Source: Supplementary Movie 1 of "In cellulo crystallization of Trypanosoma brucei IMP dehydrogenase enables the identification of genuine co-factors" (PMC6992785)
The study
The authors use a recombinant baculovirus to make Sf9 insect cells overproduce full-length T. brucei IMP dehydrogenase (TbIMPDH). They had earlier noticed that this protein can form micron-sized crystals inside the cells. They characterise this process by microscopy and use isolated crystals for X-ray structure determination.

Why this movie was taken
It is part of the basic description of TbIMPDH crystals in living cells. Infected Sf9 cells on glass coverslips were filmed by differential interference contrast (DIC), starting 5 days after infection. It is a single greyscale panel with no fluorescent marker; the shaded relief comes from the DIC optics. The virus also progressively damages and lyses cells in such cultures. The printed clock runs from 00:00 to 07:30 h:min over 151 frames, so about 3 min per frame if evenly spaced. Scale bar 20 µm.

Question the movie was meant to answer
Does a crystal form or change in these living cells over several hours, and if so, how do its size and shape change with time?

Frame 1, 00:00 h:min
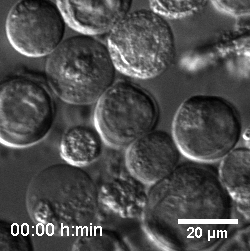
These are Sf9 insect cells five days into a baculovirus infection, turned into factories for the trypanosome enzyme TbIMPDH, which normally catalyses the IMP-to-XMP step of guanine nucleotide synthesis. In baculovirus systems generally, the virus replicates in an enlarged nucleus, and strong very late promoters then drive foreign protein to high levels until the cell lyses. If soluble enzyme exceeds its solubility limit, it can nucleate an ordered lattice that grows by adding protein from its surroundings. The movie asks whether this happens in a living cell, and how fast and in what shape. DIC would reveal a dense crystal by its sharp, straight edges.

The culture is at mixed stages of infection and damage. Many cells are round and about 20 µm or more across, larger than typical uninfected Sf9 cells, consistent with infection swelling. Several keep a crisp, smooth outline, so are probably still intact. Others look compromised: one has pale, emptied cytoplasm with granules gathered to one side, another is small and coarsely granular, and a neighbour has become a ragged clump. No cell holds an unmistakable crystal. The cell at the left edge contains a slender streak about 5 µm long, which could be an early crystal or merely an organelle or membrane fold; only persistence and straight growth would distinguish them.

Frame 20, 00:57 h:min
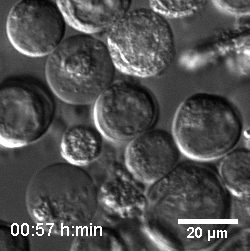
The cell at the left edge now has the strongest case for a crystal, because its streak has persisted for most of an hour rather than dispersing like a transient membrane fold. It fades and returns as the cell moves. It spans about 6 µm at the start and is sharp, straight and already 8–9 µm long at 00:18. It is nearly lost at 00:30, then clear again at 00:39 and 00:48, when it once more spans 8–9 µm. By 00:57 only a fainter line remains in roughly the same place. Reaching full length within 18 minutes and gaining nothing in the next half hour is not what steady addition of TbIMPDH at the ends would give. A rigid object or fold tilting in and out of focus explains these lengths better, so there is no evidence of growth.

This cell's margin shifts and bulges repeatedly, so it is probably still alive with an active cortex, although passive blebbing is possible. Its neighbours barely change: the pale, emptied cell and the granular ones look like stable late-infection or dead states, and no further cell visibly lyses.

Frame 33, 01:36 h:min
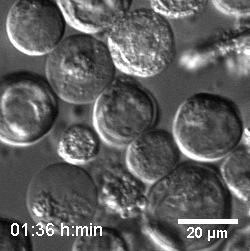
The cell at the left edge keeps reshaping its surface without showing convincing crystal growth. Doubled outlines come and go along its margin, which turns angular at 01:30 and is smooth again by 01:36, when the cell lies closer to its neighbour. This fits repeated blebbing or cortical contraction in a cell that is probably still alive, and such motion would also turn its contents through the focal plane.

The internal streak persists but now looks less like a straight needle. It is bent at 01:03 and 01:18, and at 01:36 it is a slightly curved line about 6–7 µm long, no longer than at 00:48. It runs along a smoother, rounded central region, possibly the swollen nucleus, so a nuclear-edge or membrane fold now competes more strongly with my earlier crystal reading. A thin crystal deflected by confinement or seen obliquely also remains possible.

The other cells change little, and none shows a clear new crystal.

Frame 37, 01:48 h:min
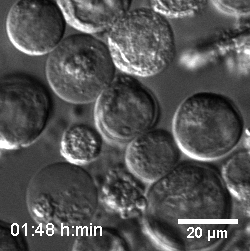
The cell at the left edge moves its contents faster than a crystal would be expected to grow or dissolve. Its curved streak is distinct at 01:36, only a short, blurred patch by 01:39–01:42, and unrecognisable by 01:48. Over the same 12 minutes the smooth central region slides out of view, finely textured cytoplasm replaces it, and the margin draws back about 2 µm from its neighbour. The whole cell has therefore probably rolled or contracted, carrying the streak out of the focal plane. A membrane or nuclear-edge fold that flattened would look the same, so the streak's loss argues against neither reading, but it gives no support for crystal growth.

In the pale, partly emptied cells, small granules change position between frames while the outlines hold still. This is probably Brownian jostling in thin, fluid cytoplasm, and does not itself show that these cells are alive. No other cell shows a new sharp-edged body.

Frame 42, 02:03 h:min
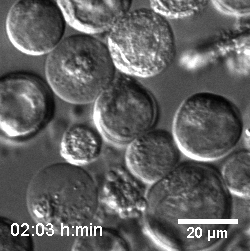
The streak in the left-edge cell was hidden rather than dissolved. It re-emerges faintly at 01:54 along the smooth, rounded central region, which returns with it, and is sharp by 02:03. It is about 6 µm long and slightly bent, close to its starting length, so two hours give no evidence of net growth. Its return with the central region suggests that both belong to one structure that the cell turns through focus, which favours a fold at the edge of a swollen nucleus. A thin crystal lodged there is still possible.

The cell's margin bulges toward its neighbour at 01:54, shows doubled contours at 01:57–02:00, then rounds up with its lower edge drawn in, probably another cycle of blebbing and cortical retraction.

In the emptied cell below, a few loose granules come into view in the clear cytoplasm. The compact mass on one side keeps its shape and loose granules were present from the start, so this fits jostling in a thinned interior rather than emptying of the packed side. No other cell gains a straight-edged body.

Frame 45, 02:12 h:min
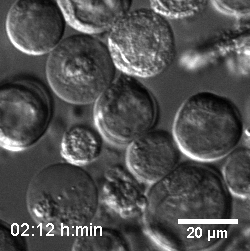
The left-edge cell goes through another round of surface remodelling, which carries the streak through focus again. The streak spans about 8 µm at 02:06, stays near that length but softens at 02:09, and is reduced to a short, blurred patch by 02:12. This rise and fall within nine minutes tracks the cell's movement, so the extra length is not evidence of growth. By 02:12 the granular cell body has shifted a few micrometres away from its upper margin, leaving a smooth, multi-contoured crescent, probably a bleb where membrane separates from the contracting cortex and organelle-poor fluid fills the gap.

The middle cell of the cluster, round at the start, now draws its upper margin into a blunt point. A narrow, organelle-poor strip rises from this shoulder into the crevice between the pale neighbour and the large, coarsely granular cell. Something stiff inside could be pushing the membrane outward, but adhesion to the two neighbours or local cortical protrusion would look the same, because no straight body is visible in the cell.

The large intact cell across the cluster shows a faint, thin line beneath its granular cap from 02:06, a weak crystal candidate that could equally be the border of a swollen nucleus.

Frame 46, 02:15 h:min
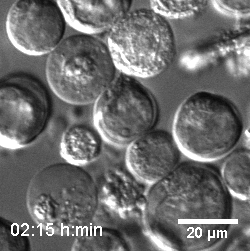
The left-edge cell continues the remodelling cycle seen at 02:12. Its smooth crescent broadens to roughly 3–4 µm as the outer margin swells upward and the granular body stays drawn back, and its nested contours simplify into one smoother zone. This is most consistent with an expanding bleb: pressure pushes detached membrane outward and fluid enters faster than organelles. Rolling of the cell could add to the effect. The streak is now lost in a diffuse patch, which fits its earlier passages through focus and says nothing about crystal growth or dissolution.

The large intact cell across the cluster sharpens the angle in its upper margin, probably through local cortical tension. The line beneath its granular cap is less distinct, so it has not passed the persistence test as a crystal. In the lower emptied cell, more granules lie in the clear cytoplasm, fitting continued diffusion, though a slight focus change may reveal some of them. No cell shows a convincing crystal.

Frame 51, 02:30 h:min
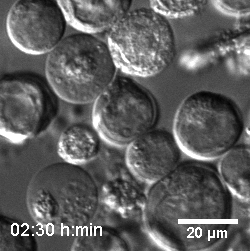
The middle cell pushes its pointed shoulder right up to the coarsely granular cell. Between 02:15 and 02:30 the thin strip in the crevice sharpens and bridges the gap, touching that cell from about 02:21. Extension in one constant direction, rather than in cycles, is unlike a bleb. A rigid body lengthening inside, such as a TbIMPDH crystal, would push the membrane this way, though adhesion pulling the cell into the crevice remains possible.

The left-edge cell retracts one bleb and inflates another, which suggests its cortex is still contracting and that the cell is probably alive. The smooth crescent on its upper side narrows sharply by 02:18, and the margin then swells toward the pale neighbour at 02:21. From 02:24 an organelle-poor zone opens on the side facing the small granular cell, becoming an angular lobe about 5 µm wide by 02:30; rolling could contribute. The streak is sharp at 02:21–02:24 and fades by 02:30. It measures about 7 µm, within its earlier range, and again borders the smooth central region, with no net growth evident.

The large intact cell keeps only faint lines beneath its cap.

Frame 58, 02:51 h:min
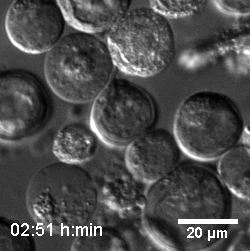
The middle cell extends a distinct taper between the pale and coarsely granular cells, changing from a round cell to a teardrop. By 02:51 the strip in the crevice has become a two-sided, straight process little more than 1 µm wide. The cell also broadens by 1–2 µm and its opposite side advances about 1 µm toward the small granular cell, which is displaced by about 1 µm in the same direction. A stiff body lengthening within the cell would load it at both sides like this, so a crystal is a reasonable guess, but none is visible and protrusion into a crevice by another route is not excluded.

The left-edge cell relaxes from a lopsided, angular shape into a rounder one. Nested contours reappear at 02:36, the sharp lower corner gives way to a smooth margin by 02:45, and by 02:51 an organelle-poor rim about 3 µm wide curves around the granular body. Bleb fluid has probably redistributed, although rolling could contribute. The streak is lost at 02:36, returns by 02:42, and is about 6 µm long at 02:48–02:51, still without net growth.

In the emptied cell, the packed granular mass stays compact while a few loose granules move nearby.

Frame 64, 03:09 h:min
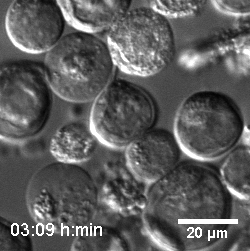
The middle cell holds and strengthens its taper, which has now lasted nearly an hour in one direction. The process between the pale and coarsely granular cells shows two smooth edges by 03:09, and the host is a clear teardrop. That persistence contrasts with the left-edge cell's blebs, which come and go within minutes, and fits a rigid support such as a crystal better than cortical pressure. DIC shows only the membrane's shape here, so the support is inferred.

The left-edge cell goes through another bout of remodelling, now pushing against its pale neighbour. Its smooth interior and streak give way to finely textured cytoplasm by 02:57–03:00, then return. Its upper margin swells between 03:03 and 03:09, advancing about 3–4 µm and forming a shoulder against the neighbour. This fits renewed blebbing with rolling of the cell body. The streak is sharp again at 03:06, with a bright part about 5 µm long and a fainter continuation curving along the rounded central region, which favours a nuclear-edge fold over a rigid crystal.

The large intact cell across the cluster again shows a faint, fairly straight line beneath its cap, perhaps a nuclear border coming into focus.

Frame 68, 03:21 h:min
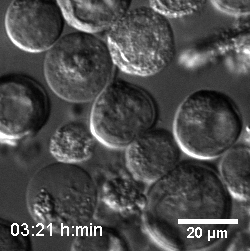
The left-edge cell abruptly pulls away from its pale neighbour, ending the push seen at 03:09. Most of the change takes six minutes: contact is lost by 03:12, and by 03:15 the upper margin has dropped about 4 µm and the lower edge has become angular. It then changes more slowly, with a smooth rim about 4–5 µm wide lying beside a compact granular body. Strong cortical contraction, with fluid displaced into the rim, could explain this. Rolling, detachment or late-infection collapse are alternatives, and the cell's stronger relief suggests a steeper, thicker profile. The streak broadens into a soft patch by 03:15 and a blunt wedge by 03:21, within minutes of the shape change, so this is probably reorientation or folding rather than crystal growth.

The large intact cell across the cluster loses the line beneath its cap, weakening that crystal candidate. A smooth patch about 5–6 µm wide appears beside it by 03:18 and remains at 03:21. Its diffuse borders fit a shifted nucleus or surface bulge, but an out-of-focus crystal cannot be excluded.

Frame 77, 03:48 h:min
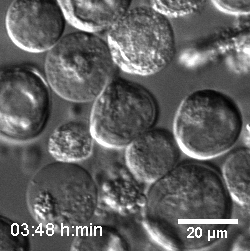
The middle cell now begins to deform at its lower end as well as its upper one. Its smoothly rounded margin beside the small granular cell develops a sharp corner at 03:30. From about 03:33 a faint straight line runs a few micrometres from that corner along the small cell's flank, and is distinct by 03:48. The small cell loses the notch in its margin and flattens along this line, probably because it is pressed. A dark straight furrow also becomes clearer inside the upper part of the middle cell, leading toward its taper. Straight features aligned between two opposed points make a TbIMPDH crystal spanning the cell likely, although a tensed membrane fold could produce part of this.

The left-edge cell swings back from its retraction, which weakens my suggestion of late-infection collapse. By 03:24 it has swelled back toward its pale neighbour, its smooth rim widens again between 03:36 and 03:42, and by 03:48 the margin is once more beside the neighbour. The streak is sharp at 03:24, a soft wedge by 03:42, and a crisp line about 5–6 µm long at 03:48, so the wedge was an orientation effect and the structure has not grown.

The large intact cell's smooth patch fades, making a crystal there less likely.

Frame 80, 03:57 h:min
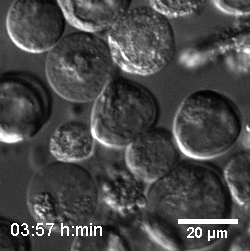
The middle cell now shows the first straight contour inside its body. By 03:57 a second thin line lies parallel to the margin just within the sharp lower corner, and the straight line along the flank of the small granular cell is firmer than at 03:48. Two aligned straight edges that persist while the margin around them stays still are what the side of a narrow crystal would give, though membrane drawn taut over a smaller object is still possible. Nine minutes is too short to measure lengthening.

The left-edge cell contracts again, much as it did at 03:12–03:15, which strengthens the case for recurring cortical contraction in a cell that is probably still alive. Its margin is rippled beside the pale neighbour at 03:51 and has smoothed and drawn away by 03:54. By 03:57 its lower side is an angular corner and a smooth rim about 3 µm wide curves around the granular body; rolling could produce part of this shape. The streak shortens at 03:51, is a soft patch by 03:54 and is unrecognisable by 03:57, which fits reorientation or defocus better than dissolution of a crystal.

The large intact cell across the cluster shows only texture beneath its cap.

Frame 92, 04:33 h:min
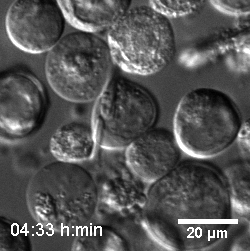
The intact cell in the middle of the cluster now gives strong evidence of a TbIMPDH crystal. The straight contour inside its lower corner is still narrow at 04:15 and sharpens into a pointed blade by 04:21. By 04:33 the blade measures roughly 14–15 µm, with straight edges running past the cell's once-rounded lower margin. Its tip has slid along the flattened side of the small granular cell, which is consistent with pressure on that neighbour. A dark straight furrow also sharpens in the cell's upper part, running up toward the taper between the pale and coarsely granular cells, so the blade is probably the lower part of a longer structure. A rigid lattice adding enzyme at its ends could stretch the membrane this way; other work reports that crystals grown inside insect cells can exceed the cell's diameter severalfold (PMC10894269). A preformed crystal turning into view could add to the apparent lengthening, so a growth rate is premature.

The left-edge cell keeps cycling; its streak returns by 04:33, about 5 µm long and not grown.

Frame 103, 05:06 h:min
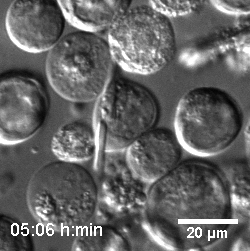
The intact cell in the middle of the cluster now almost certainly contains a growing TbIMPDH crystal. Since 04:33 its pointed blade has become a straight rod with two parallel edges, about 17 µm long, up from about 14–15 µm. The tip advances steadily, roughly 4 µm in 33 minutes, or about 0.1 µm per minute. The inner end shifts 1–1.5 µm the same way, so some of the advance is probably sliding. The rod also seems to thicken, from about 2 to 2.5 µm between its two edges, which is near the resolution limit; rolling of a square-sided needle could mimic this. Thick needles with a square base are the form described for this enzyme in insect cells (PMC10894269). Sustained elongation in nearly one direction makes a membrane fold or a crystal merely turning into view less likely.

The rod reaches about 6 µm past the cell's lower margin without visible collapse of the cell, so stretched plasma membrane probably still sheathes it, but DIC cannot exclude a puncture. In the upper part, the straight furrow runs on into the taper between the neighbours, now clearly broader than when it first appeared.

The left-edge cell keeps remodelling, with its streak still about 5 µm long.

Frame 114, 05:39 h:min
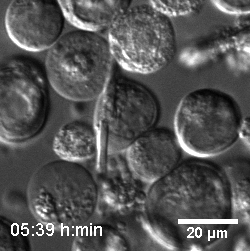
The crystal in the middle cell persists, but its lengthening has slowed sharply. The rod keeps its straight, parallel edges and orientation, and its tip advances only about 1 µm in 33 minutes, against roughly 4 µm in the previous interval. Its width shows no clear change. Assembly-competent enzyme may be running low, or the stretched membrane and the debris now touching the tip may resist further extension; a tip dipping out of focus could also hide some growth. The rod shifts sideways by less than 1 µm, and the small granular cell stays flattened against it. The host cell keeps its outline and contents, so protrusion has not visibly caused lysis.

The left-edge cell still remodels quickly: its margin becomes angular and the streak disappears by 05:18, the streak returns by 05:24, and between 05:33 and 05:39 the cell expands about 5 µm toward the pale neighbours. Granular cytoplasm then surrounds a smooth, rounded interior with the streak curving along its edge, further favouring a nuclear-border fold over a crystal.

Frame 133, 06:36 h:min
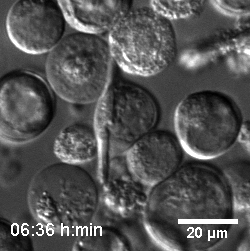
The crystal-bearing cell keeps its rod and continues to lengthen it. After allowing for a small drift of the whole field, the lower tip has advanced about 3 µm in 57 minutes and the inner end about 1–1.5 µm the same way, so the visible rod is roughly 18–19 µm long, with little further change in width along its lower part. This is slower than at 04:33–05:06 but somewhat faster than in the preceding half hour. Enzyme simply running out would not give that order, so intermittent resistance, sliding or tilt of the tip probably shapes the apparent rate. Contact with the debris clump has not blocked the tip, which now lies along its edge. At the other end, the taper works further up between the pale and coarsely granular cells, so elongation is not confined to the visible rod.

The host forms a spindle-like sleeve around these straight edges, consistent with stretched membrane still covering them, while the rest of the cell bulges as a rounded side lobe whose lower part has become fainter. No lysis is visible.

The left-edge cell still remodels, retracting by 05:48, swelling by 05:57, and rounding again by 06:36. Its streak comes and goes without growing, unlike the rod.

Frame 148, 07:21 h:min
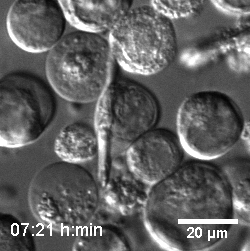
The crystal-bearing cell holds the lower tip of its rod almost steady, advancing only about 1 µm in 45 minutes relative to neighbouring cells. The inner end moves by a similar or smaller amount the same way, so sliding could account for much of this. The upper end tells a different story: the process between the pale and coarsely granular cells brightens and creeps upward along the coarse cell's margin, where its true tip is hidden. Net TbIMPDH assembly therefore cannot be said to have stopped; the lower end may be held back by the debris or a tight membrane while the other end still extends. The rod's outer profile looks slightly broader and its furrow less distinct by 07:21, which fits modest thickening combined with a slight roll or focus change better than dissolution. The host keeps its spindle-like sleeve without visible lysis.

The left-edge cell repeats its fast cycle: a pointed lower margin at 07:00, rounding by 07:06, swelling against its pale neighbour at 07:12, then by 07:21 a granular body drawn back behind a smooth rim about 5 µm wide. Its streak shortens, curves along the smooth interior and disappears with these movements, again favouring a nuclear-border fold over a growing crystal.

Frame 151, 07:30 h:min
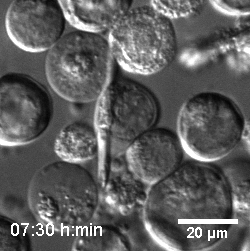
The crystal-bearing cell ends the movie with its spindle effectively unchanged over nine minutes: the lower tip stays at the debris clump and the upper taper stays wedged between the pale and coarsely granular cells. At the recent slow rate, less than half a micrometre of growth would be expected, so this cannot show that TbIMPDH assembly has stopped. The whole spindle now spans about 45 µm, more than twice the host's original diameter, and the sleeve still surrounds the rod without visible lysis. Over the movie the crystal mainly lengthened, as preferential addition of enzyme at the ends would produce, with its lower tip fastest around 04:33–05:06. It probably also thickened, because the rod's edges moved apart by roughly half a micrometre after 04:33; a slow roll could contribute. The visible inner end is probably not the lattice's true end, because straight edges continue above it.

The left-edge cell completes another remodelling cycle. Granular cytoplasm spreads into its smooth rim by 07:24–07:27, then by 07:30 the angular lower side rounds and the margin draws in about 1 µm, with a doubled contour. Bleb refilling and cortical retraction probably explain this, with some rolling. Its streak is not recognisable, and its identity remains unresolved.

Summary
Baculovirus-infected Sf9 cells overproduce TbIMPDH. When enough competent enzyme accumulates, it can assemble into a crystal that elongates and deforms its host. Most neighbours, whether intact, emptied or granular, changed little over 7.5 h. The left-edge cell remodelled its surface repeatedly, probably by blebbing and cortical contraction. Its streak came and went with these movements and never grew.

The middle cell was round at 00:00 and had a pointed upper margin by 02:12. From 02:21 a narrow process bridged the crevice to the coarsely granular cell, and by 02:51 the cell was a teardrop. Its lower margin formed a corner at 03:30, and straight edges appeared there by 03:57. They sharpened into a blade by 04:21–04:33 and a protruding rod by 05:06. The lower tip advanced about 4 µm in the half hour to 05:06, then only about 5 µm by 07:30. The visible spindle grew from roughly 38 µm at 05:06 to about 45 µm at the end.

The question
Yes, with strong evidence in one cell. A needle-like crystal very probably grows inside the middle cell, stretching it from a sphere into a narrow spindle with a rounded side lobe. Growth is mainly lengthwise. Smaller thickening is likely: the rod's edges moved from about 2 to 2.5 µm apart after 04:33, and the upper taper widened from little more than 1 to about 2.5 µm between 03:09 and 05:06. Rolling, focus and the arrival of a thicker part of the crystal could contribute to both. The movie does not show nucleation, and the taper at 02:21–02:51 suggests that growth began well before the rod was visible. The upper tip is hidden behind a neighbour, so total length and exact rate remain uncertain. The upper furrow and the lower rod are offset sideways by about 3 µm, so this could be one stepped crystal or two overlapping ones. DIC cannot identify the protein, but thick, square-based needles are the reported form of this enzyme in the insect-cell cytosol (PMC10894269).

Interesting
The host cell's membrane apparently stretches around the crystal without visible lysis. Membrane reserves or a weakened cortex might allow this. In another movie from the same study, the host quickly rounds up when its long crystal breaks, so I am fairly confident that such sleeves are covered and under tension. A membrane dye with an impermeant DNA dye would test this here.

The spindle extends in both directions, but not in step: the upper process leads before 03:00, the lower tip is fastest around 04:33–05:06, and both creep later. This could reflect sliding, mechanical resistance or different addition rates at the two ends. Other work holds that crystal size depends mainly on how much folded protein the cell can make (PMC10894269), but here the lower tip slowed and then partly recovered, which supply alone would not explain. Confidence is low, because the ends are partly hidden. Three-dimensional imaging with pulse-labelled, crystallisation-competent enzyme could separate these.

Only one cell develops a convincing crystal, although several look infected. Nucleation may be a rare step, or expression and infection stage may differ; across proteins, the crystal-containing fraction of such cultures ranges from under 1% to over 90% (PMC11961387). I am confident of the observed heterogeneity, not its cause; small or defocused crystals could be missed. Tracking many cells with infection and expression reporters alongside crystal onset would test this.

